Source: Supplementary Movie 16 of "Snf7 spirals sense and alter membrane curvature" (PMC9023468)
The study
The authors use high-speed atomic force microscopy (HS-AFM) to film purified budding yeast Snf7, the main ESCRT-III protein, assembling on artificial lipid bilayers. They vary the support under the bilayer (flat and rigid, nanopatterned, or soft) and ask how Snf7 spirals behave on each.

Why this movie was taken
It is one of several close-ups of individual Snf7 spirals on a soft support. The bilayer (DOPC/DOPS, 6:4) lies on a layer of PDMS, a soft silicone about 10 µm thick; Snf7 was used at about 3 µM. No other ESCRT-III protein is named for this movie. There are no cells and no fluorescence: the greyscale shows surface height, with brighter normally meaning higher. The small panel at left is the live recording of one spiral, with the time in seconds printed above it (000 to 366). Panels to its right, present by the end of the movie, are averages of frames over the second ranges printed above them. Black strips at panel edges carry no image data, probably from drift alignment. Scale bar 50 nm.

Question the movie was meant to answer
Does the shape or height of a single Snf7 spiral on a soft support change over time, and if so, where and how?

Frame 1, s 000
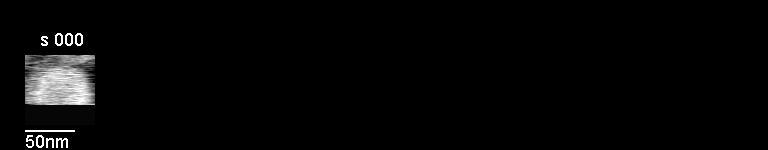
Snf7 is the main filament-forming subunit of yeast ESCRT-III, the machinery that bends and cuts membranes from the inside of their necks, for example when endosomes form intralumenal vesicles. From other work, Snf7 monomers open on negatively charged membrane, here supplied by DOPS, and polymerise into filaments that curl into flat spirals. Turns wound tighter or looser than the filament's preferred curvature should store elastic energy, so a spiral has been proposed to act like a loaded spring that could buckle out of plane. A rigid support would hold the bilayer flat and block that release; the PDMS beneath this bilayer can yield, so the experiment asks whether one spiral changes shape or height when its membrane is freer to deform. With Snf7 the only ESCRT-III protein named, any change would have to come from the polymer, the membrane and its support, or the scanning tip.

At the start, the Snf7 assembly already stands above its surroundings as a broad, rounded patch roughly 55–60 nm across, with lower membrane at its upper flanks and its lower part cut off by the image edge. Scan-line streaks hide individual turns, and no central hole or peak is clear, so I cannot yet say whether the spiral is flat or domed. This is the baseline for later height changes.

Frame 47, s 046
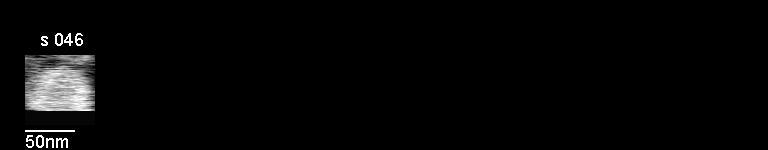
The Snf7 spiral holds its size and height over these 46 s. Its rounded upper edge keeps the same curve, with an outer radius of about 28 nm, and it stays well above the lower membrane on its flanks, so it shows no net growth, disassembly or buckling. More of its lower part comes into view, but only because the drift-aligned window shifts.

Single scans show a slightly lower interior only now and then, but the 0-46 s scans taken together show it throughout, about a quarter of the spiral's apparent height below the outer band. Its coming and going is therefore mostly scan noise. The inner part of this spiral rests flat or slightly dished, and is not raised into a dome.

If the filament is storing elastic energy, it is not visibly releasing it yet. Adhesion to the bilayer and the membrane's resistance to bending are probably enough to hold it down, even on PDMS. Slow exchange of subunits or small movements of the turns could continue unseen at this resolution.

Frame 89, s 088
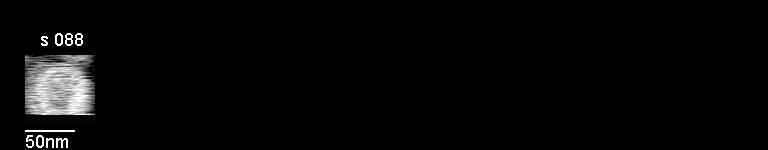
The Snf7 spiral now shows a ring-like profile, with a raised outer band around a slightly lower centre. The dip is about as deep at 53-67 s as at 74-88 s, and the outer edge holds its size, so the spiral is neither sinking at its centre nor visibly growing or coming apart. One flank stands higher than the rest, but scan tilt or tip effects could cause that.

The scans from about 60 s on, taken together, resolve structure inside the band: a faint inner ring roughly 17 nm across, probably the innermost turn of the filament, nearly as high as the outer band, with a small low spot at its middle. That low spot stays above the surrounding membrane. A small filament-free hole is the simplest explanation: Snf7 resists very tight curvature, so the innermost turn may leave bare membrane that a blunt tip cannot fully reach. Nothing yet shows the centre buckling upward or downward.

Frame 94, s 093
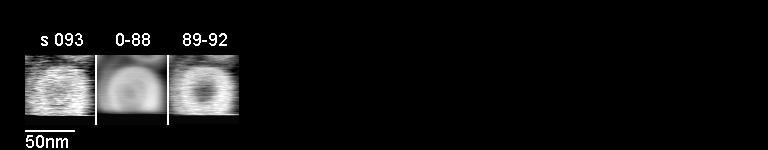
The Snf7 spiral has switched shape and switched back: its centre drops within one second, between 88 and 89 s, stays low through 92 s, and is nearly level again at 93 s. The 89-92 average shows a pit roughly 20 nm wide and three to four times deeper than the shallow dip seen before. The faint inner ring of the 0-88 average cannot be made out in it, so it is the innermost turn, or the membrane it covers, that has changed height.

The outer edge keeps its size, so the change is confined to the inner part of the spiral. Both transitions are abrupt, with no visible gradual sinking or refilling. This makes loss and regrowth of inner filament less likely and suits an elastic snap between two shapes, with the centre probably bending down into the yielding PDMS. Tip force could also push a soft centre down, or help trigger the switch. A change in tip sharpness alone fits less well, because the outer rim does not sharpen similarly. One episode cannot establish stored spring energy as the cause.

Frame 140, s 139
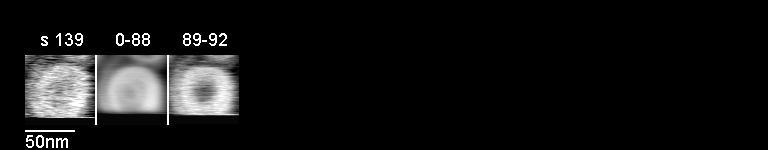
The Snf7 spiral has settled back into its nearly level shape and keeps it in every scan through 139 s. The interior lies as slightly below the rim as it did before the drop, with no trend, and its flicker from one scan to the next is no larger than the scan noise. The outer edge keeps its size, so I see no net growth or disassembly.

The spiral thus recovered from the drop with no obvious lasting damage, which further weakens the idea that its inner turns were lost. The level shape has now lasted at least ten times longer than the pit, so it is probably the more stable state, with the lowered centre a brief excursion across an energy barrier. Routine tip tapping was not enough to push the centre down again, although a momentary rise in force at 89 s remains possible. A single excursion still cannot separate spontaneous buckling from a tip-triggered one.

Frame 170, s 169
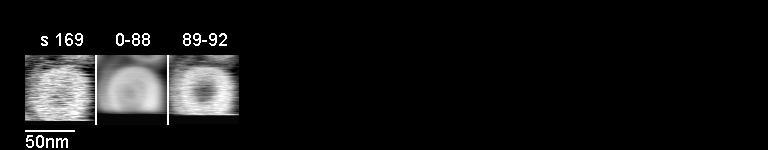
The Snf7 spiral stays in its nearly level state in every scan through 169 s. The shallow dip inside the rim neither deepens nor fades beyond scan noise, even in the last scans, and stays at about a quarter of the depth of the 89-92 pit. The outer edge keeps its size, with no sign of net growth or disassembly.

The level state has now lasted about 77 s since the recovery, close to the 89 s recorded before the first drop. The spiral therefore seems to have returned to much the same state, rather than being left weakened and prone to collapse. If the drop was spontaneous, the inner turns and their membrane probably rest in an energy well that thermal motion rarely lets them leave. Continued scanning without a second drop also argues against ordinary tapping being enough, though an occasional harder tap could still be the trigger.

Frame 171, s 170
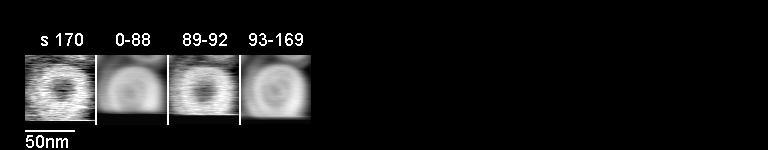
The Snf7 spiral has dropped its centre a second time. It was nearly level at 169 s, and within one second a distinct pit opens in the middle, about as wide as the 89-92 pit, while the outer edge keeps its size. The 93-169 average confirms that the spiral had returned to its earlier form: a raised outer band, and inside it a faint inner ring some 17 nm across around a small low centre. So this is not the end of a slow sinking, and the inner turn was still in place when the centre fell.

A repeat at the same place, with the same abruptness, makes a chance scan error unlikely and supports two preferred shapes. The inner turn and its membrane probably snap down into the PDMS together, since losing that much filament in a second, after fully regrowing it once, would be harder to explain. The level state lasted 77 s this time and at least 89 s before, since the first stretch began before the recording did; two waits cannot define a rate. Tip-triggered switching remains possible, and this single scan cannot yet show whether the low state will last.

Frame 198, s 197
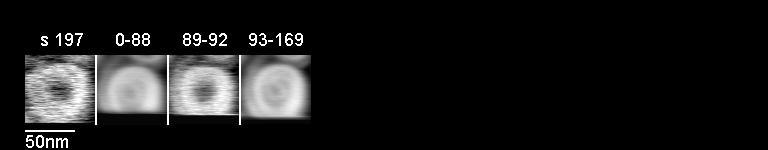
The Snf7 spiral is now holding its centre down. The pit is present in every scan from 170 to 197 s, against 4 s for the first drop, with no brief return to level. Its outline and darkness flicker with the scan streaks, but it neither widens nor refills over these 28 s, and the outer edge keeps its size. The inner ring of the level shape cannot be made out in the first half or the second half of this episode.

The lowered centre is therefore a metastable shape in its own right. The inner turns and their membrane probably rest in a second energy well, bent into the PDMS. One hard tap might have started the drop, but would not by itself keep the centre low through many later scans; a lasting rise in tip force still could, although the outer rim and the scan noise look unchanged. Inner filament loss is again harder to dismiss while the pit persists, though its unchanged width argues against continuing disassembly from the inside. Another abrupt recovery would favour bending.

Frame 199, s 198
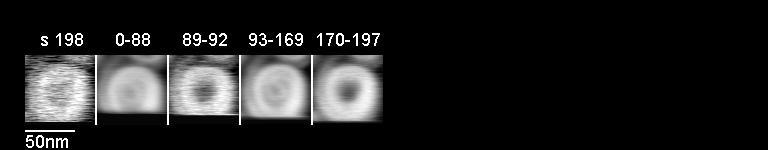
The Snf7 spiral has brought its centre back up, again within one second: the pit present at 197 s is gone at 198 s, leaving a noisy, nearly level interior inside an outer edge of unchanged size. This is the abrupt recovery that would favour bending. Regrowing the same inner turn twice, each time in about a second, is hard to reconcile with subunit-by-subunit assembly: a ring about 17 nm across would need roughly 18 subunits at the ~3 nm repeat seen in crystals of Snf7 (PMC4720517).

The 170-197 average shows a well-defined pit, again roughly 20 nm wide, inside a continuous raised rim. The low state lasted 28 s this time and 4 s before, as might happen if chance triggers each escape. A shift in tip force could still be involved.

The pit floor lies close to the level of the surrounding membrane. A patch of flat, bare membrane would also look like this, but if the inner turn is still attached, its membrane must sit lower than the surroundings by nearly the filament's height. The level state looks like the flat spiral, because its centre never stands above the rim.

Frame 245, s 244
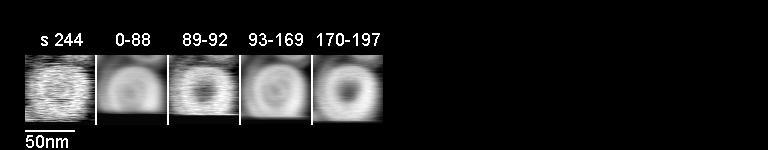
The Snf7 spiral is back in its nearly level state and keeps it in every scan from 198 to 244 s. The interior again lies only slightly below the rim, as before the drop, and varies no more than the scan noise. The scans taken together recover the inner ring inside the outer band, so the inner turn has come back to its former height. The outer edge keeps its size, so the polymer shows no net growth or loss.

The longer second drop therefore did not begin a lasting collapse: the inner turns and their membrane recovered just as they did after the first. So far the centre has been low for 32 of 245 s. If thermal motion alone drives the switching, that share would put the two shapes only about 2 kT apart in energy, separated by a higher barrier that makes switches rare. Two drops make this a rough guess, and force from the tip could bias it.

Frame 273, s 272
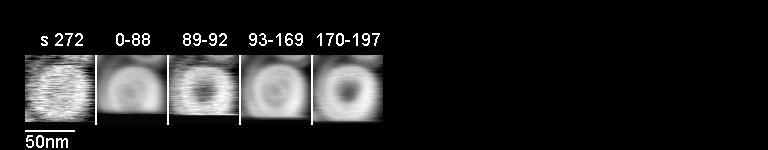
The Snf7 spiral stays in its nearly level state in every scan through 272 s, with no shallow drop and no trend toward a lower centre in the last scans. The outer edge keeps its size, so the polymer shows no net growth or loss. No new averaged panel has been added since 198 s, so the authors also scored no drop here.

The level state has now lasted about 75 s, close to its two earlier stretches of at least 89 s and 77 s. The longer second drop has therefore not made the inner turns noticeably readier to fall again, which argues against accumulating damage to the filament or membrane. Chance escape over an energy barrier remains the simplest reading, but the similar waits could also reflect slow strain build-up or periodic tip effects, and three are too few to decide.

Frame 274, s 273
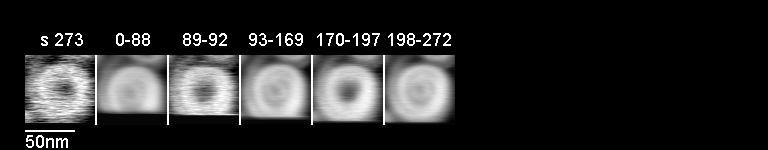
The Snf7 spiral has dropped its centre a third time, again within one second: the interior was nearly level at 272 s, and at 273 s a pit lies inside an outer edge of unchanged size. The 198-272 average shows a raised outer band around only a very shallow dip, so the spiral had recovered its earlier form, and no drop interrupted that stretch.

That average also resolves the inner ring, some 17-20 nm across, that was there before the earlier drops. It is about as wide as the pit that replaces it, so the part that moves is probably the innermost turn with its membrane, going down together rather than detaching and regrowing.

The level state has now lasted at least 89, then 77 and 75 s. Purely random escape usually gives more scattered waits, so slow strain build-up or a periodic tip effect deserves more weight, though three waits cannot exclude chance. This single scan cannot show how long the low state will last.

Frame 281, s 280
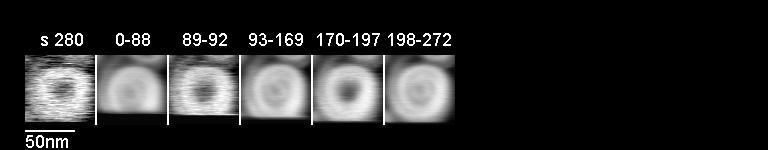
The Snf7 spiral is staying in its third drop: the centre remains below the rim from 273 through 280 s, inside an outer edge of unchanged size. That is already about twice the first drop's 4 s, so 273 s was a real switch into the low state rather than one bad scan.

The pit looks deepest at 274-275 s and patchier afterwards, with a slightly higher band crossing it at 276 and 279 s. The inner turns could be rising briefly or fluctuating within the low shape, but the band lies along the scan lines and does not last, so I read it as noise rather than partial recovery. The pit keeps about the same width, with no sign of the inside being progressively stripped of filament.

The same inner zone has now held a low shape in three separate episodes, which fits a recurring second energy well. A sustained rise in tip force remains possible, and the pit itself does not show whether its floor still carries filament.

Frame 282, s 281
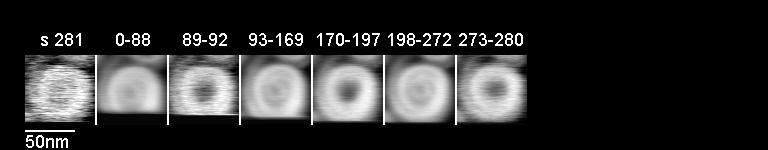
The Snf7 spiral has raised its centre for the third time, again within one second: the interior is low at 280 s and noisy but nearly level at 281 s, while the outer edge keeps its size. Another recovery this fast again favours the inner turns and their membrane moving together over filament loss and regrowth. This single scan cannot yet show whether the level state will last.

The 273-280 average confirms a central pit of similar width. It lies a few nanometres from the site of the 170-197 pit, partly because the whole spiral has drifted; once that drift is followed, the two pits are about equally deep. The inner turn thus falls to much the same low shape each time. Its floor still stands slightly above the lowest membrane outside the spiral, so bending into the PDMS is not seen directly, although a blunt tip could hide the true depth.

The three low states lasted 4, 28 and 8 s, scattered as chance escape would predict, unlike the similar level waits of at least 89, 77 and 75 s. Leaving the level state may therefore need slow strain build-up or a tip effect, but three cycles are too few to tell.

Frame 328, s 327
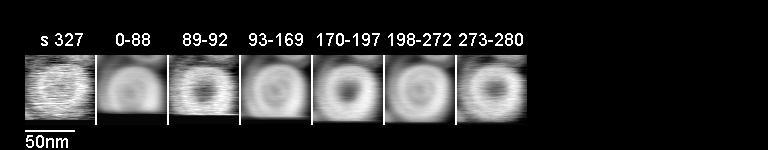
The Snf7 spiral has held its centre near the rim's height in every scan since the third recovery, so 281 s began another lasting level state rather than a one-scan flicker. The slight dip inside the rim is easier to see in some scans, such as 289, 319 and 327 s, than in others, such as 304 s, but these changes do not carry over from scan to scan and stay within the noise of earlier level stretches. The outer edge keeps its size, with no net growth or loss of polymer, and the inner ring can again be recovered when scans are combined.

Three drops have therefore left no visible damage to the inner turns or their membrane. The centre has been low for about 40 of 328 s, which keeps the rough 2 kT preference for the level shape, if switching is thermal. This level state is about 47 s old, still short of the earlier 75-89 s waits, so it cannot yet separate chance escape from slow strain build-up or a periodic tip effect.

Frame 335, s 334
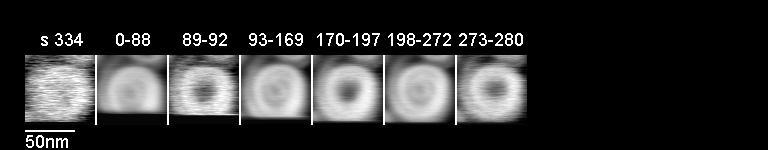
The Snf7 spiral stays in its nearly level state through 334 s. Its interior sits slightly below the rim, no deeper than the average of this stretch, and the scans up to 334 s show no sign of the inner turns starting to give way. The outer edge keeps its size, so there is no visible net growth or loss of polymer.

If drops were preceded by slow sinking, the centre should be trending downward as this wait lengthens, and I see no such trend. Strain could still build up in the filament without changing its height. This level state is now about 54 s old, still below the earlier 75-89 s waits, so it does not yet test whether the switching is regular or left to chance.

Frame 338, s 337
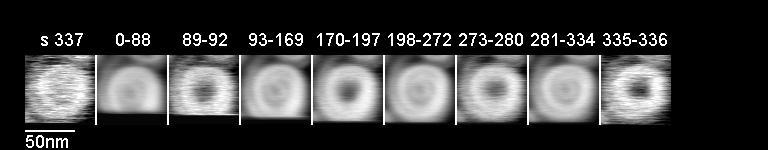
The Snf7 spiral has dropped its centre a fourth time and recovered: level at 334 s, it has a clear pit at 335 and 336 s and is nearly level again at 337 s. Both switches again take no more than about a second, and the outer edge keeps its size. Losing and regrowing the inner turn within about 2 s is hard to imagine, so the filament and its membrane most likely move together.

The 281-334 average resolves the inner ring inside the rim around a small low centre, so the inner turn still occupied the centre before this drop. The 335-336 pit reads as the deepest so far, with its floor down at about the level of the lowest membrane outside the spiral, but it rests on two scans of higher contrast.

This level state lasted only 54 s, after at least 89, 77 and 75 s, which weakens my case for regular timing. The waits have shortened each time, perhaps by chance or because the level state is becoming less stable. Low states of 4, 28, 8 and 2 s remain scattered, as random escape would give, but so brief a drop could also follow a passing rise in tip force.

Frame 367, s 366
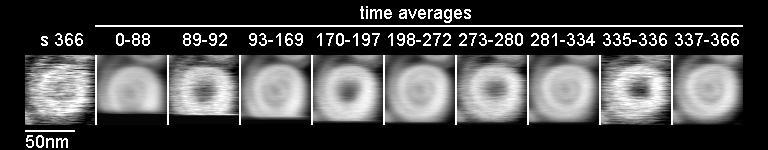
The Snf7 spiral ends the recording in its level state. Its interior stays noisy but near rim height in every scan from 337 s, and the 337-366 average again shows a raised outer band with the inner ring inside it around a small low centre. Four drops have left the outer edge the same size, about 55 nm across, and the inner turn back in place. This last wait is cut off at 30 s, so it cannot show whether level waits really are shortening.

Over the movie, the centre was low for 42 of 367 s, in four episodes of 2 to 28 s, with no intermediate stage resolved at one scan per second. Snf7 on a soft support can therefore change height at its centre, reversibly and without visible growth or loss. The innermost turn and its membrane probably snap between a flat shape and a lowered one about 2 kT apart, if switching is thermal. These data cannot exclude tip force as a trigger, or show directly that the membrane under the low centre bends into the PDMS.

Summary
Snf7 filaments curl into flat spirals on negatively charged membrane. From other work, turns held away from their preferred curvature should store elastic energy, and a soft support may let the bilayer bend and release it. Here one spiral, about 55 nm across, kept its outer edge the same size for 367 s, with no visible net growth or disassembly. Its centre switched between a nearly level state and a low state with a pit roughly 20 nm wide. The centre was low at 89-92, 170-197, 273-280 and 335-336 s, 42 s in all, and level in every other scan, including at the end. Each switch took about a second or less. Each level average contains an inner ring 17-20 nm across, nearly as high as the outer band, probably the innermost turn; it cannot be made out in the low state and is back after each recovery. The innermost turn and its membrane snapping between a flat and a lowered shape fits best, but tip force could trigger or bias it.

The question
Yes: this spiral changes height over time, reversibly and only at its centre, while its outline stays the same. The movie answers whether, where and when clearly: scans at 88-89, 92-93, 169-170, 197-198, 272-273, 280-281, 334-335 and 336-337 s bracket the eight switches, and no scan falls between the two states. It answers how only partly. Speed and repeated recovery argue against loss and regrowth of filament, but one scan per second resolves no intermediate. The level centre never stands above the rim, so level looks like the flat spiral. The low floor lies close to the surrounding membrane; if the inner turn is still attached there, its membrane must be bent down by nearly the filament's height, but heights are uncalibrated and bare membrane would look similar. In two other Snf7 spirals filmed on PDMS in the same study, a central ring also gave way to a pit within a scan or two, without lasting recovery. A larger spiral on a rigid support kept a small central hole without visibly opening, but it was scanned more slowly, so softness is not proved to be the cause.

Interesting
1. The innermost turn switches while the outer turns stay put. Tightly curved turns may be more strained, or less firmly bound. A simulation study argues that spiral tension alone does not buckle the membrane and that the filament must also tilt (PMC6806514), so a twist of the filament is a rival cause. I am confident of the pattern, not the cause. Compare pit width with inner-turn size across spirals, and vary DOPS content.

2. Level waits (at least 89, then 77, 75 and 54 s, then 30 s cut off) vary less than low ones (4, 28, 8 and 2 s). Three complete waits this even would arise by chance only about 3% of the time if escape were random. Leaving the level state might need slow strain build-up or a periodic tip effect; the shortening waits could mean weakening. Confidence is low with four cycles. Collect dwell times from many spirals at several tip forces and support stiffnesses.

3. The first three pits are about equally deep once drift is followed, so the low shape is reproducible. The 2-s drop at 335-336 s reads deeper, in two scans of higher contrast. Whether a deeper low state exists is uncertain; faster line scans through the centre, with calibrated heights, would test this.

